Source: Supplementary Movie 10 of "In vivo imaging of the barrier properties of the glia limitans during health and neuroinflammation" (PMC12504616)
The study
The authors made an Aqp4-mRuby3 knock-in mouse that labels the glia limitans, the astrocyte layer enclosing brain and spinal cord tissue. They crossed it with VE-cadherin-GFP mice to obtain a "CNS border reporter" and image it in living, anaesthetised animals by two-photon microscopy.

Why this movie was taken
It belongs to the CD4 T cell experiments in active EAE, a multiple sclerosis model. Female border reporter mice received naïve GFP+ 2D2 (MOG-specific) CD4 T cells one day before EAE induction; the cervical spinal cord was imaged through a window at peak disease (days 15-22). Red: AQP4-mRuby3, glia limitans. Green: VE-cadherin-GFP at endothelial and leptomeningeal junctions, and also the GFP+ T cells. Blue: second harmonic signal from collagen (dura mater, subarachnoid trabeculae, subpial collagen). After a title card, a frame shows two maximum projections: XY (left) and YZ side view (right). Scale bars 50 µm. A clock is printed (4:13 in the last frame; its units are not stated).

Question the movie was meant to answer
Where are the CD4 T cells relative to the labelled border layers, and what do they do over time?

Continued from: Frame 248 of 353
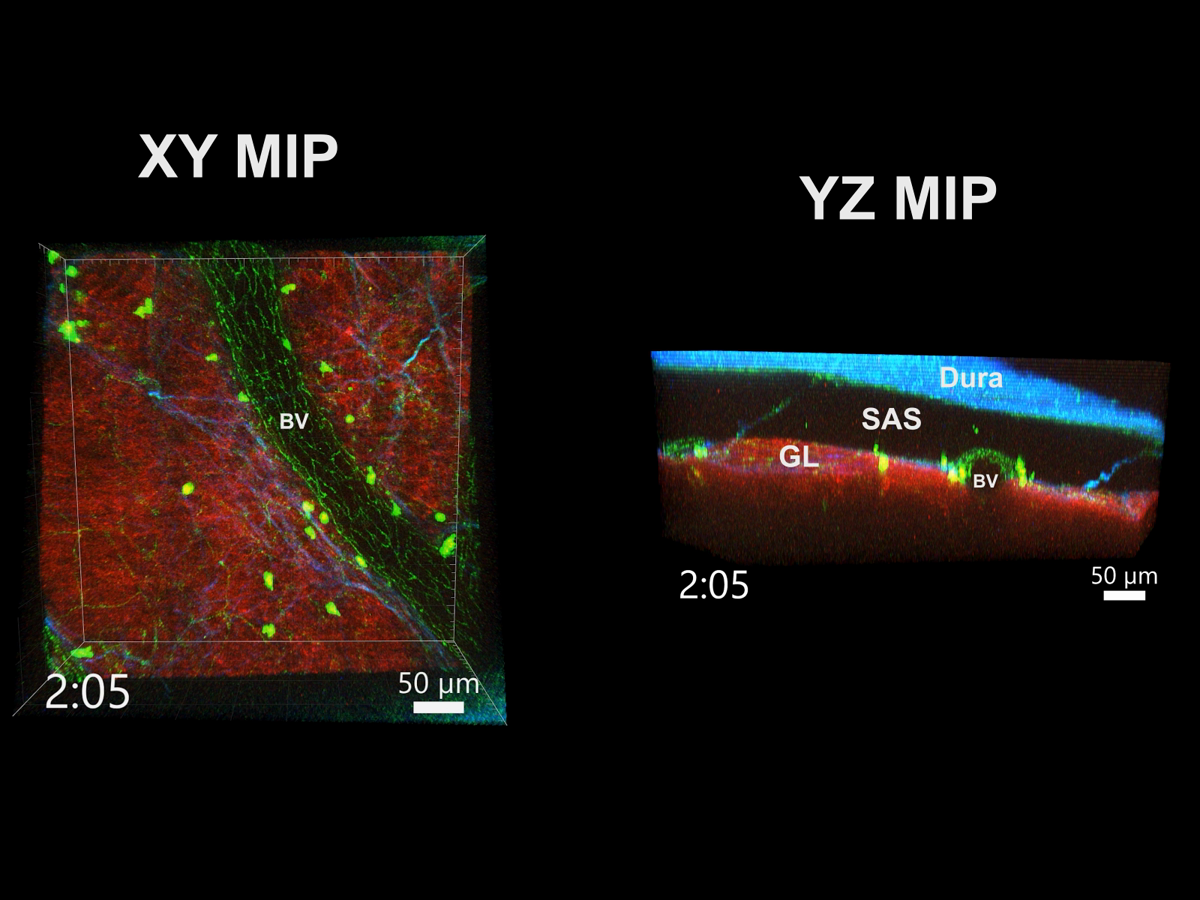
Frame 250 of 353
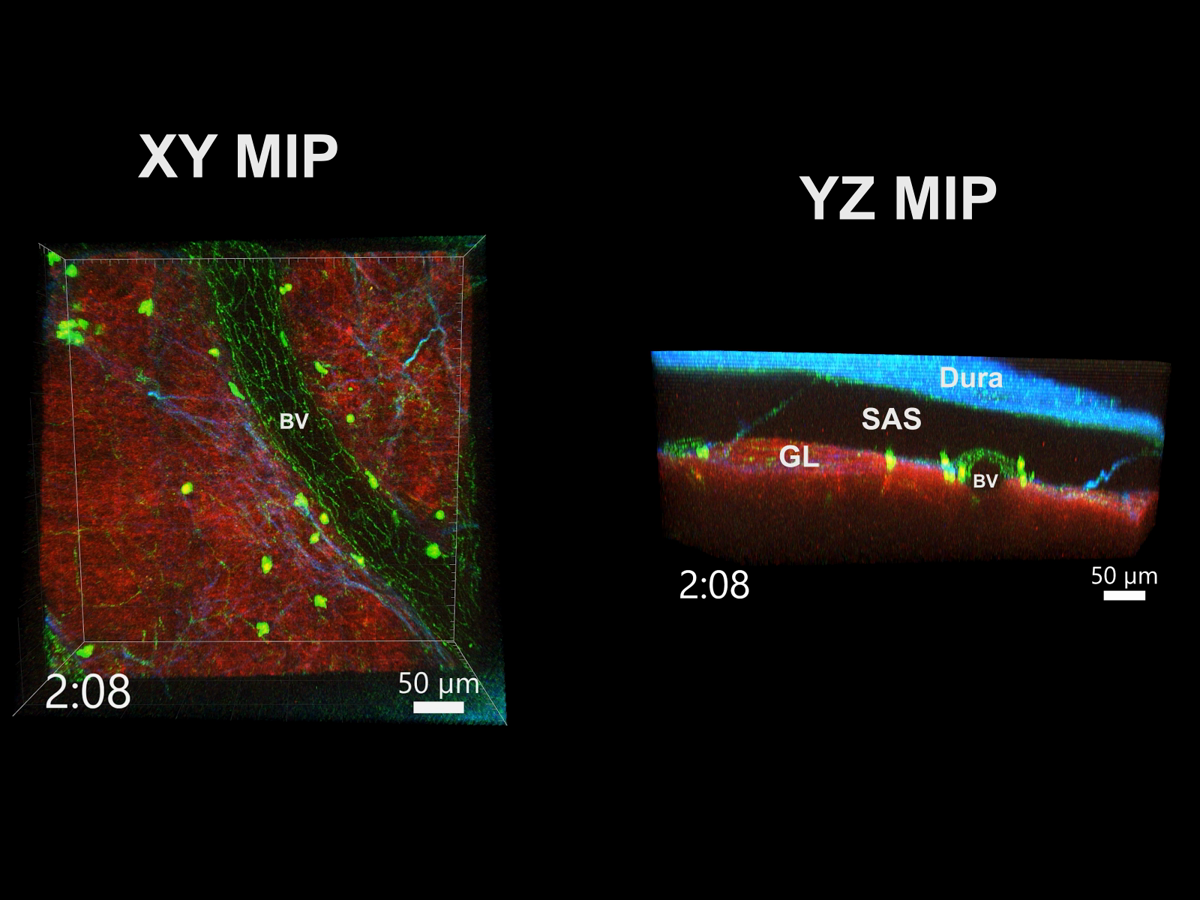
The 2D2 cells take a second crawling step, again mainly at the leptomeningeal surface. Two cells over the glia limitans shift about 15 µm, one at the vein's collagen-rich flank moves about 10 µm along it, and another farther up stretches lengthwise. An elongated cell across the vein rounds up as it moves about 15 µm. Several compact cells barely move, including one in the collagen-rich niche, so the fibres do not steer or hold all cells alike.

A body on the far flank nearly fades, either by leaving the imaged volume or slipping behind the vessel. The speck above the vein disappears from the subarachnoid space, so it may have drifted in CSF.

From the side, most GFP+ bodies remain at the AQP4-mRuby3 border, but two faint GFP patches lie beneath it. The one deep to the vein becomes clearer and sits about 9 µm from its former faint position; the other has shifted about 12 µm. Junctions of fixed vessels should not move, so these may be dim T cells in the cord or in a perivascular sleeve. Neither was seen to cross.

The first step came near 1:04 and this one near 2:08, so volumes are about one large unit apart. Most cells remain matchable, which favours minutes.

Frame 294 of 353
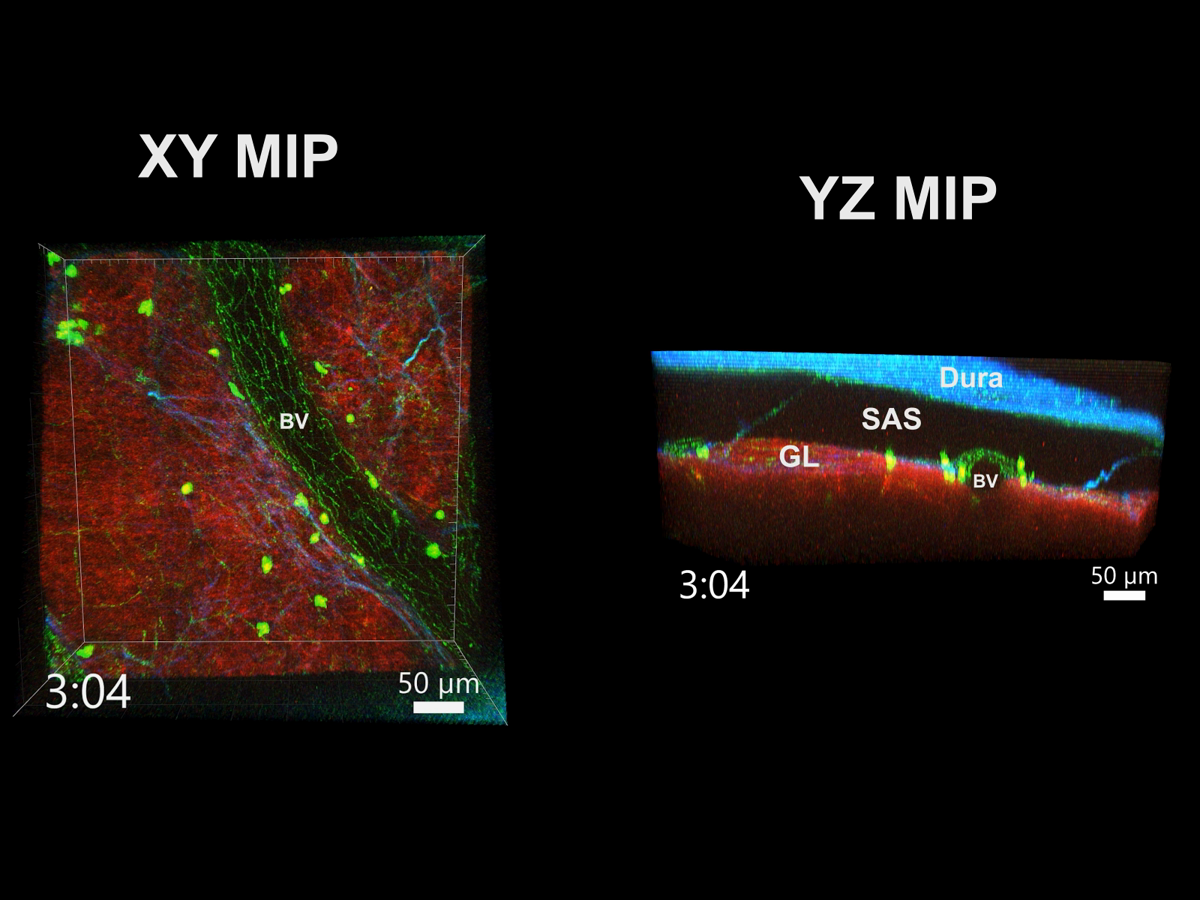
The 2D2 cells show no new crawling or crossing from 2:08 to 3:04. Every GFP+ body keeps its place and outline along the vein and over the glia limitans, and the signal grain again matches, so this is the same held volume and says nothing about arrest.

The streak dipping into the cord beneath the GFP+ body at the smaller vessel is still there after two rounds of T cell movement. That persistence favours a fixed structure, probably a penetrating vessel wrapped in AQP4-bearing endfeet, over a T cell migrating inward, although a stalled cell remains possible. Another GFP+ body, over the open glia limitans, has a faint tail below it that reaches under the AQP4-mRuby3 surface. The tail was already there at 0:00 and has kept its place while the cell above it shifted about 12 µm from its starting position in this view. It is therefore probably a second fixed structure that the cell is crawling over, rather than a protrusion probing the border.

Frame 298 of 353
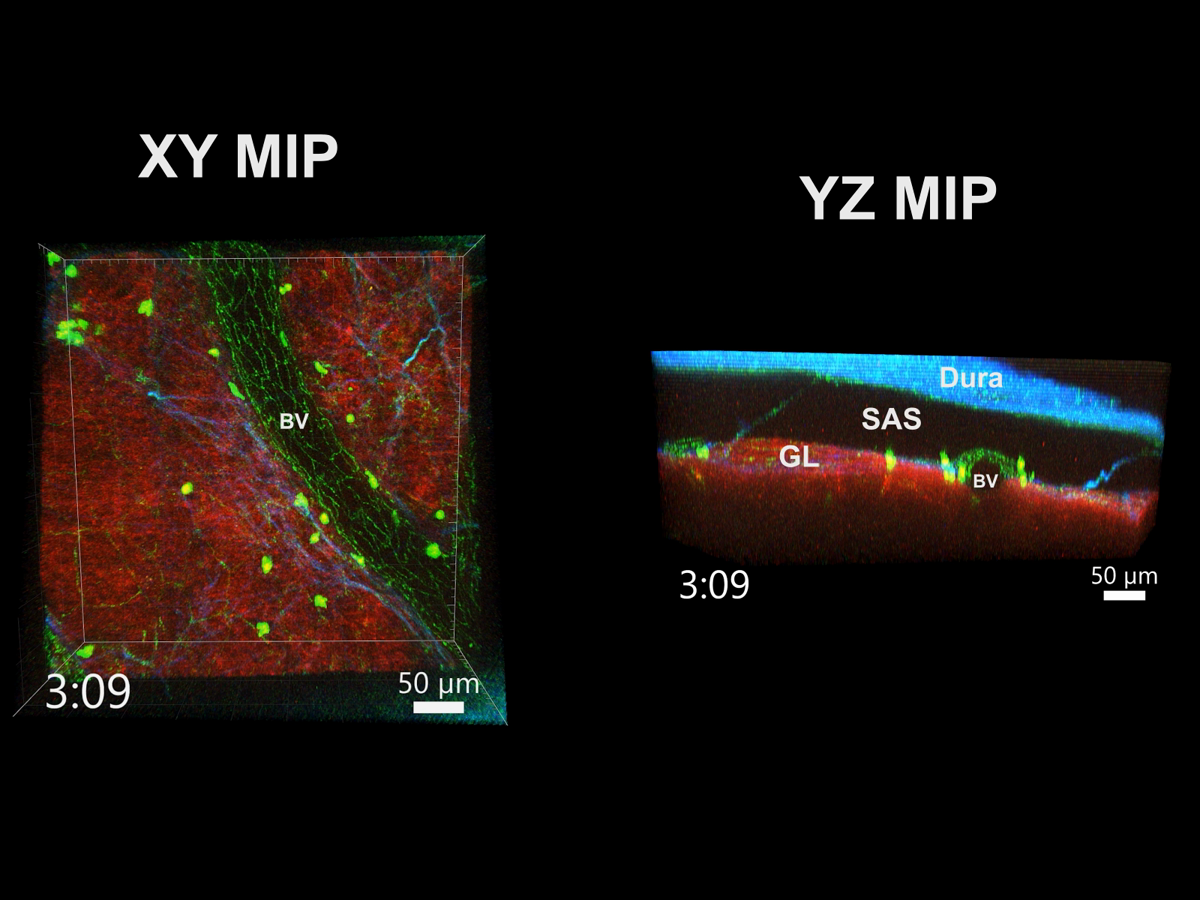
The 2D2 cells make no visible move from 3:04 to 3:09: each keeps its position and outline beside the vein and over the glia limitans, and none crosses. With the signal grain also unchanged, the same volume is still displayed, so this adds no evidence of arrest.

The tail below the GFP+ body on the open glia limitans is narrow, roughly 25-30 µm long and mainly carries AQP4 signal. That fits endfeet around a penetrating vessel better than a T cell protrusion, though axial blur remains possible. If so, this T cell has been passing a perivascular entrance, where antigen-presenting cells are known to gather in EAE, but the projection cannot prove they touch. The dim GFP patches deeper in the cord hold still only because the volume is held. They had shifted between the previous volumes while the streak and tail stayed fixed, so motile cells explain them better than parenchymal vessel junctions. Whether such cells lie in neural tissue or in a perivascular sleeve remains open.

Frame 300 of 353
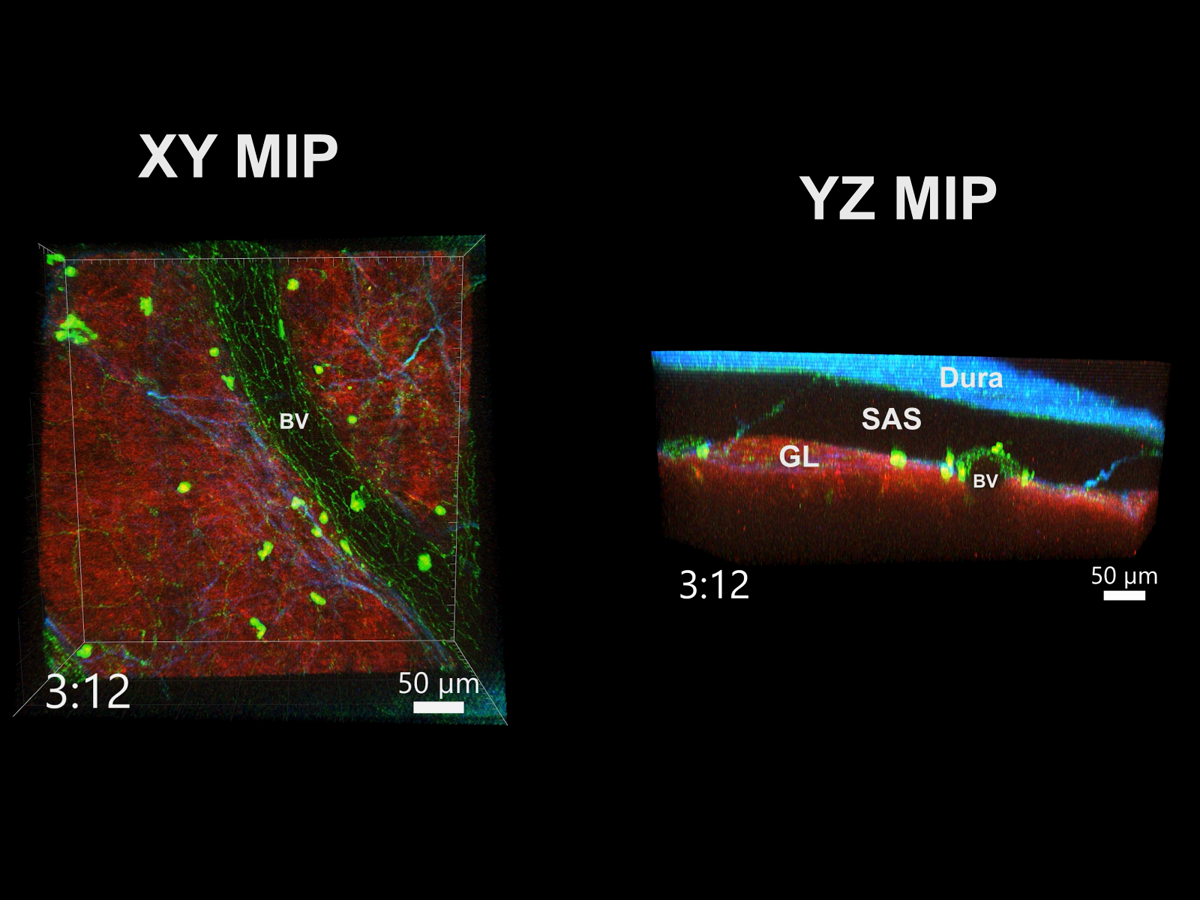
The 2D2 T cells take a third crawling step, and one now appears to climb onto the vein's outer surface. A cell leaves the far flank and a ragged-edged one appears about 25 µm away over the VE-cadherin network. From the side, a new GFP+ body sits on the vein's roof, facing the CSF, while the far-flank signal shrinks. The roof body is probably the same cell, though a neighbour also shifts toward the vein's midline. Others move 10-20 µm along the collagen-rich flank or over the glia limitans, stretching or bending, while two niche cells stay nearly still. This mix fits crawling with pauses, perhaps at antigen-presenting cells.

The AQP4-bearing tail stays exactly where it was as the GFP+ body above it moves off, which strengthens the penetrating-vessel reading: the cell crosses over the structure without following it inward. Below the border, the dim GFP patch deep to the vein shifts about another 12 µm toward the collagen-rich side, again more like a motile cell than a vessel.

Changes at 1:04, 2:08 and 3:12 show regular volumes. On a minutes-and-seconds clock, typical net movement is about 4-5 µm per minute, with a few cells reaching 15-25, consistent with surface patrolling broken by pauses.

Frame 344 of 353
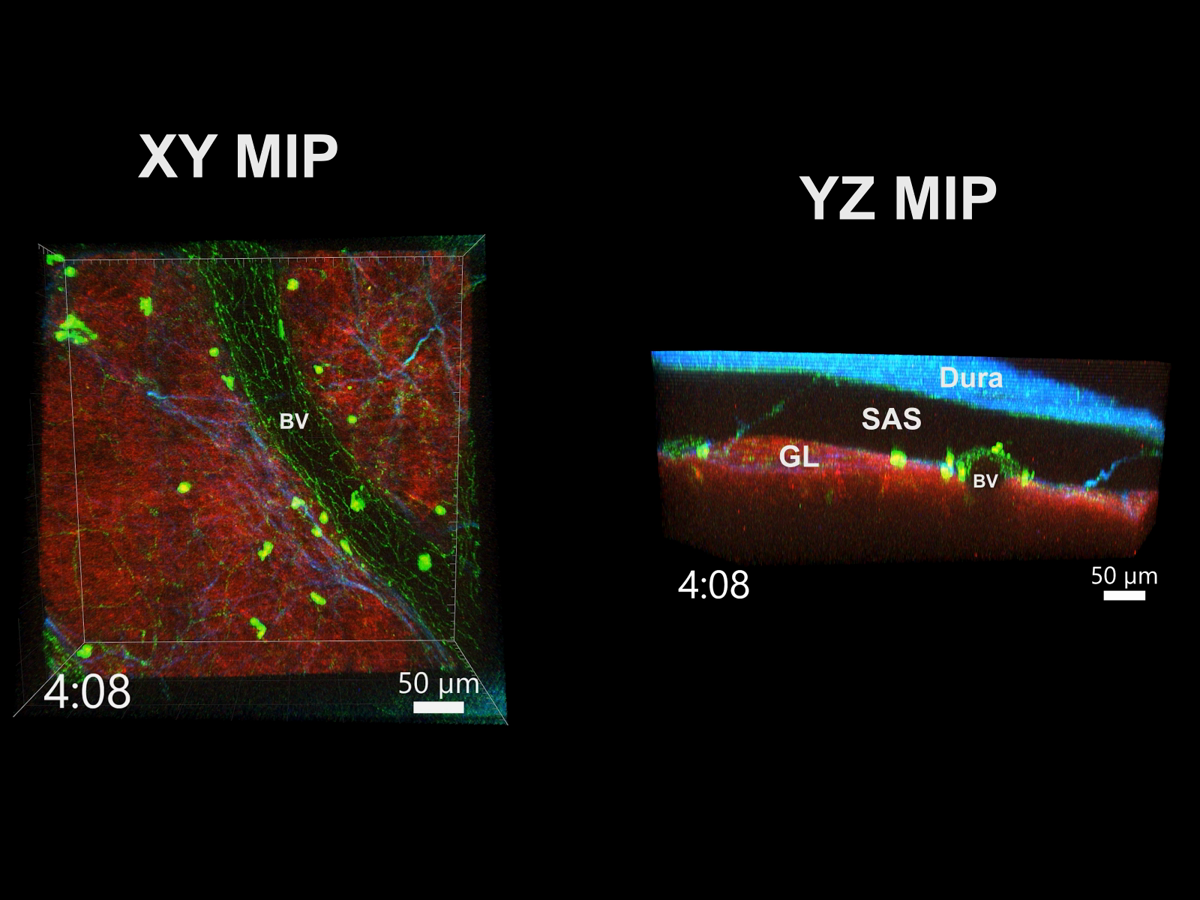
The 2D2 cells show no new crawling, shape change or crossing from 3:12 to 4:08. The signal grain is again unchanged, so the third-step volume is probably still on display and this is no evidence of arrest.

The held view helps place the cell on the vein's roof. Its GFP+ body bulges beyond the VE-cadherin outline toward the CSF, which favours a cell on the outer, leptomeningeal face of the vessel over one crawling inside the lumen. Blood flow is not visible, however, and axial blur could push a luminal cell's signal outward. If it is outside, the vein wall is probably part of the surface these cells patrol, as is known for effector T cells on leptomeningeal vessels in EAE.

The AQP4- and GFP-bearing streak beneath the smaller vessel has now outlasted three rounds of T cell movement, strengthening the case for a fixed penetrating vessel.

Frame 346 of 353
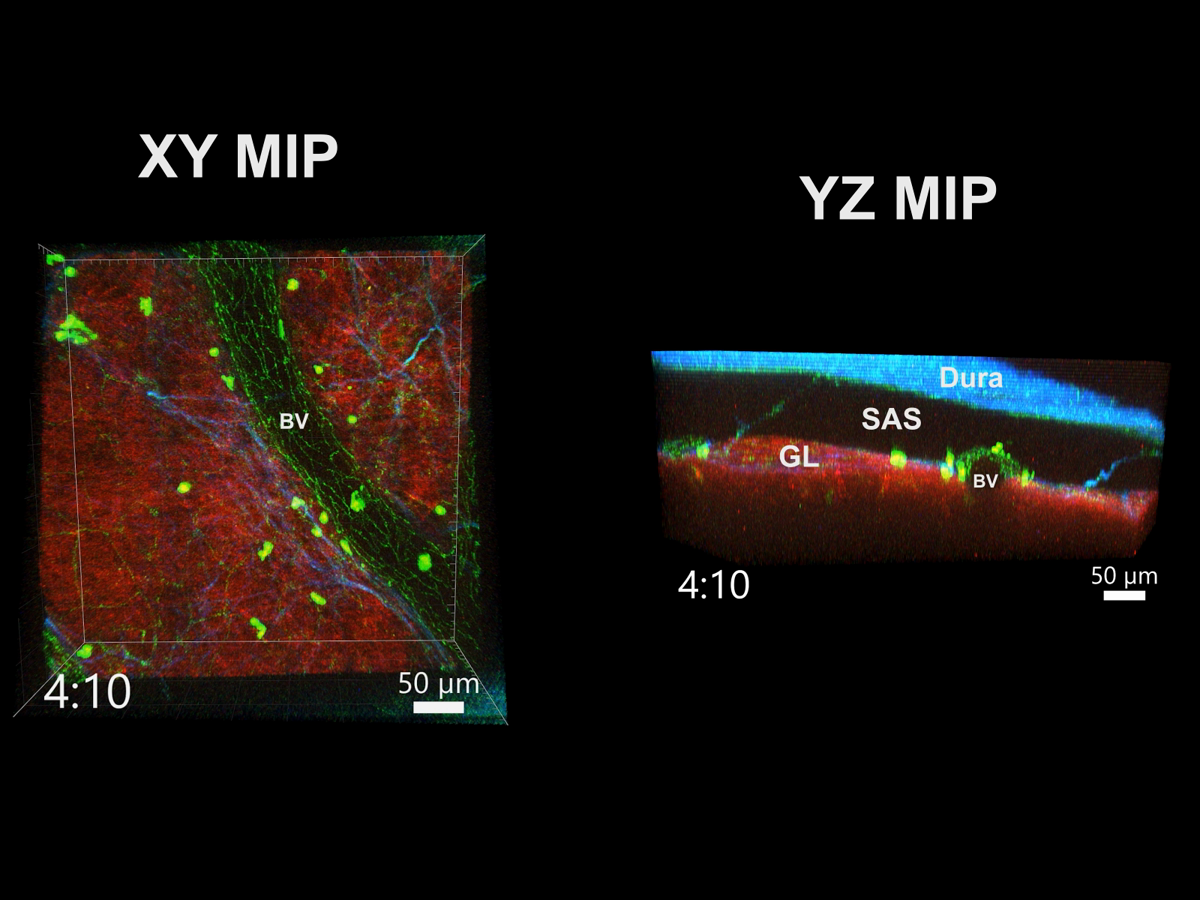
The 2D2 T cells do not visibly crawl, change shape or cross between 4:08 and 4:10. The cells on the vein's roof, in the collagen-rich niche and over the glia limitans all keep their outlines, and the unchanged signal grain again points to a held volume. If volumes come every 1:04, the T cells have been sampled only four times. The movie can therefore show net surface movement, but not the turns, brief contacts or probing between samples.

The streak beneath the smaller vessel still carries overlapping AQP4-channel and GFP-channel signal and lies just below the bright GFP+ body. Its forked, unmoving outline best fits a penetrating vessel with endothelial junctions inside an endfoot sheath; a resident phagocyte autofluorescent in both channels or a stalled T cell would also persist, but is less likely. So far, the evidence supports most T cells patrolling the leptomeningeal side of the glia limitans. The dim GFP patches beneath it, which shifted between volumes, may be a few cells already deeper, but no entry has been followed.

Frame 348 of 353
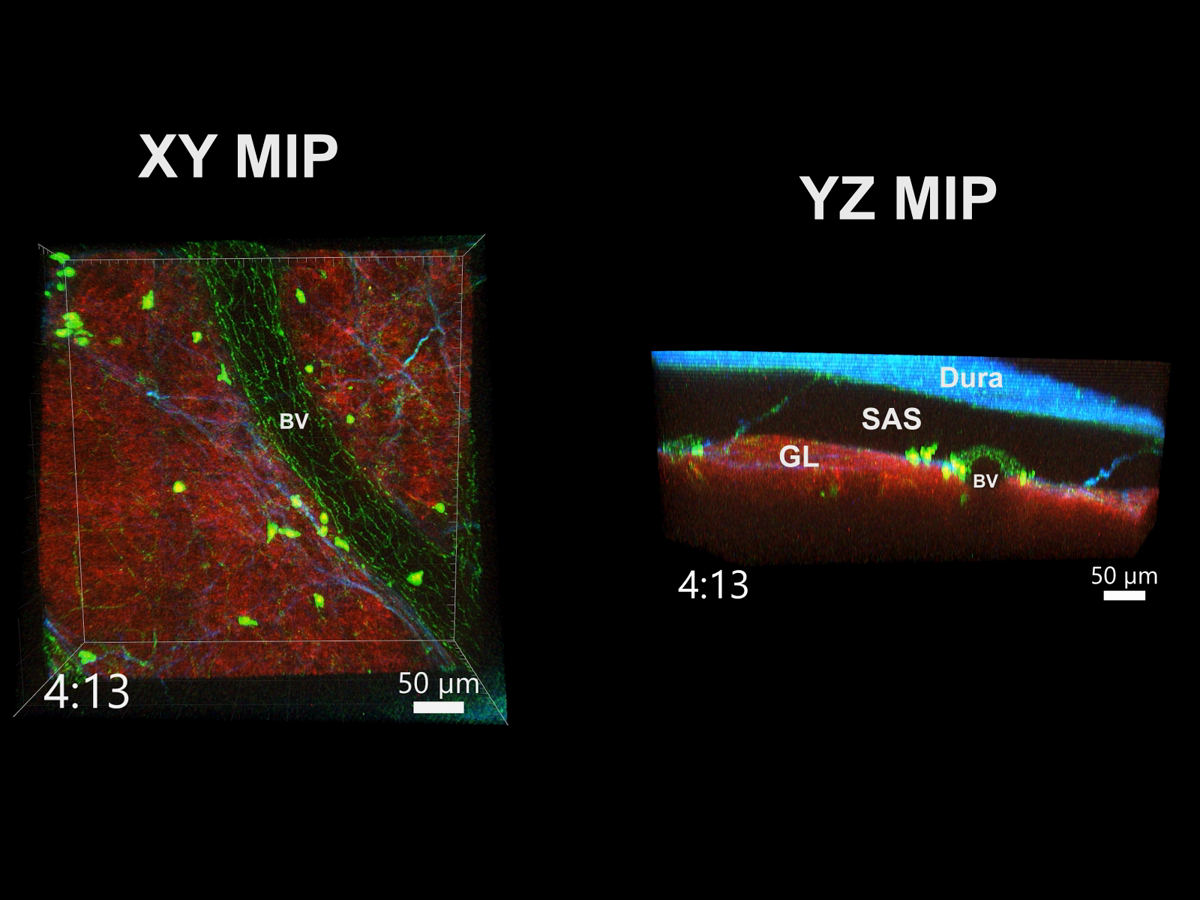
The 2D2 cells take a fourth step, still crawling over the leptomeningeal surface. One cell beside the vein moves about 20 µm away from it, and another over the vessel network shifts a similar distance. Others grow pointed ends, as polarised crawling T cells do. Near the collagen-rich flank, a bilobed body gives way to two adjacent cells about 20 µm away, probably a pair separating or a newcomer joining one cell. The niche cells barely move, which fits local retention, perhaps by antigen-presenting cells.

The ragged roof cell disappears from both views without a matched successor. It may have crawled away, detached into CSF or, if luminal, been carried off by blood, so its outer-surface placement is less secure. A separate GFP+ cluster at the volume's edge loosens. The streak beneath the smaller vessel and the fixed tail both remain, supporting penetrating vessels.

Below AQP4-mRuby3, the GFP patches become much brighter. The one deep to the vein lies about 25 µm from where it was first faintly seen; another shifts about 9 µm and a compact spot appears beside it. Such movement suggests T cells inside the cord or its perivascular sleeves. They were not traced from the surface, so the crossing itself is unseen.

